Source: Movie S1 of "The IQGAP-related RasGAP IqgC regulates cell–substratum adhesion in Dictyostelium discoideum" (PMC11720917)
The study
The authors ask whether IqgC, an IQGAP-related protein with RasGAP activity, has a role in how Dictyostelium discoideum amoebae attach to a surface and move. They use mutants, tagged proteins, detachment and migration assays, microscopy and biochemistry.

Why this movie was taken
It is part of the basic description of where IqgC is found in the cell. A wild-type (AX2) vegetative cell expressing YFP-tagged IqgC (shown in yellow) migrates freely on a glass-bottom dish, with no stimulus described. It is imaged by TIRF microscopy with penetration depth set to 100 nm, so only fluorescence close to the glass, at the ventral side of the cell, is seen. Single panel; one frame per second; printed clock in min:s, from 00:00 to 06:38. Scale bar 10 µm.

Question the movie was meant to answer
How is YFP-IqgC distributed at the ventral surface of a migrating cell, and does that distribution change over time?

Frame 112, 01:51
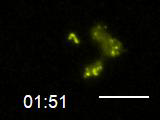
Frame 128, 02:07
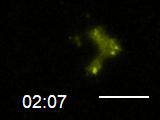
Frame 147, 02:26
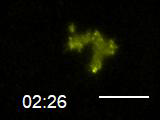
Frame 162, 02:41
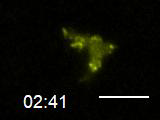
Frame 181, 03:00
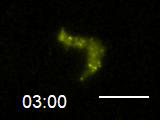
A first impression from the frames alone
The two ends of a transient IqgC arc appear to become the lasting anchor positions of the next front. Frames: the bright arc at 01:51 collapses to a bar by 01:53 and almost vanishes. A faint isolated speck at 02:05-02:16 lies, within a few tenths of a micrometre by eye, where the arc's outer end was. A spot stays at that position while a front spreads over it (02:26), through 02:50 and 03:00, until about 03:13-03:18. The bar's inner end also coincides with the later bright band along the front's inner margin, which is among the last parts to withdraw (03:21-03:24). The notes treated the arc, the isolated speck and the later front punctum as separate events. Inference: a brief IqgC-rich structure, perhaps a failed cup or pseudopod edge, may leave attachment seeds that the next pseudopod uses. That would link the macropinocytic and adhesive pools of IqgC. Identity across sampled frames is inferred from position alone.

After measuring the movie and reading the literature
An adhesion spot appears where an arc touched
In one crawling amoeba, one end of one brief bright arc of IqgC was followed at the same place by a spot that stayed fixed for 82 seconds while the next part of the cell spread over it; the other end was not, and one case cannot show that arcs seed adhesions.

A migrating Dictyostelium cell expressing YFP-IqgC was filmed by TIRF, which shows only what lies close to the glass. At 01:46 a bright hook of IqgC appears ahead of the cell, detached in the TIRF plane. It straightens into a bar and fades by about 01:57. The first reader proposed that its two ends become lasting anchor points of the next front.

The decisive tests, a second channel for paxillin B or actin and many arcs compared with matched arc-free touchdowns, cannot be run on these files. The count is one of two ends of one arc in one cell.

The inner end fails. Its remnant wanders by several pixels and dims, and the later band builds at another point when the front spreads there.

The outer end holds from frame 118. A separate spot is resolved there beside the bar's remnant and tracked to frame 199, 82 seconds later, masked only at frames 150-151. Net displacement is about 0.26 µm. It is faint after the arc, brightens as the new front arrives and vanishes as that front withdraws. Before frame 118 the arc covers the site, so continuity rests on intensity: never below 23 counts over a background of 3.6 ± 1.0. The reader's stated refutation, a gap of several seconds, is not met.

The simplest account is that a cup rim or protrusion edge touched down, most of it left, and one contact matured into an ordinary adhesion focus. The paper describes such foci: stationary, colocalised with paxillin B, lasting 95 ± 11 s. Bursts are not needed: 32 of 36 long-lived tracks tied to a new touchdown had none.

Several measurements go against seeding or weaken it. The arc's end matches the spot to under a pixel only in frames 111-112. A random point in the new area lies within 2 px of a long-lived focus 13% of the time. Foci exceed the area expectation in burst sites, but on two to seven events and less so for the longest-lived. Two of five burst sites left no focus of 25 s. Paxillin B generally reaches foci before IqgC, and cups and foci recruit IqgC through different domains.

Five other movies gave no confirmed detached burst, so repetition is untested. The source text read and Fig. 1 show stationary foci but no arc at a birth site. I found no report of this handover in the papers searched. It is seen once; its cause, and the identity of both structures, are untested.

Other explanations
1. Causal seeding by the arc (about 12%). For: handover without a dark gap; foci of at least 25 s in 3 of 5 burst sites; touchdown-born tracks in burst areas against the number expected from area: 7 against 3.4 (at least 15 s), 4 against 2.2 (25 s), 2 against 1.4 (40 s), counts from a check. Against: the excess shrinks for the long-lived foci that matter most; no significance test was run, pixels are not independent and bright areas favour detection; 2 of 5 burst sites left no focus of 25 s; 1 of 2 arc ends failed; IqgC reaches cups through its RasGAP domain and foci through RGCt.
2. Coincidence (about 10%): in the 21.9 µm² newly covered, a random point lies within 1 px of a focus of at least 20 s with probability 0.035 (0.068 for either of two ends), within 2 px 0.13 (0.25), within 3 px 0.27 (0.47). The best match came from picking frames 111-112, so the position match alone is weak; the handover in time is what argues against chance.
3. Drift, repeated frames, saturation or compression (below 1%): spot far above noise and fixed, no duplicates.
4. Membrane remnant or retraction fibre on the glass: possible for 118-140 and compatible with the best account as a precursor; the later brightening under the front and loss with its withdrawal fit a focus.

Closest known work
Nearest opened: PMC11720917 (source): same IqgC foci, stationary, about 95 s; no arc or birth site in the passages read.
PMC12871552 (review, same group; opened in passages): IqgC at macroendocytic cups by its RasGAP domain and at ventral foci by RGCt, focus lifespan 1-2 min, attachment of new protrusions discussed; the two pools are treated separately.
PMC10806400 (opened in passages): IqgC enriched on forming macropinosomes from patch activation to closure, then lost, RasG-dependent; this could explain a brief bright arc. No hit for ventral, TIRF, adhesion or foci.
PMC12340833 (opened in passages): paxillin B focus lifetimes and vinculin; no hit for pseudopod or macropinocyt-.
PMC3206032 (abstract only): adhesions form downstream of ventral actin waves in mammalian cells. PMC5154761 (abstract only): Ras/PIP3 patches organise cups and basal waves.
Left as new: one observed handover, one end of one arc to one long-lived spot, with cause untested.

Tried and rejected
Both ends becoming anchors: rejected, 1 of 2. A dark gap that would refute identity: searched in every frame 109-199, none, but the spot is resolved on its own only from 118 and masked at 150-151. Position match as proof: rejected. Enrichment in burst areas: 2.0-fold at 15 s, 1.8 at 25 s, 1.4 at 40 s over the area expectation, too few events and untested. Repeat in other movies: none found; the detector does recover the S1 bursts, 4 in its general form and 5 in the S1-tuned form. Lack of bursts in rasG-null S4 says nothing about RasG, because wild-type S2 and S3 lack them too.

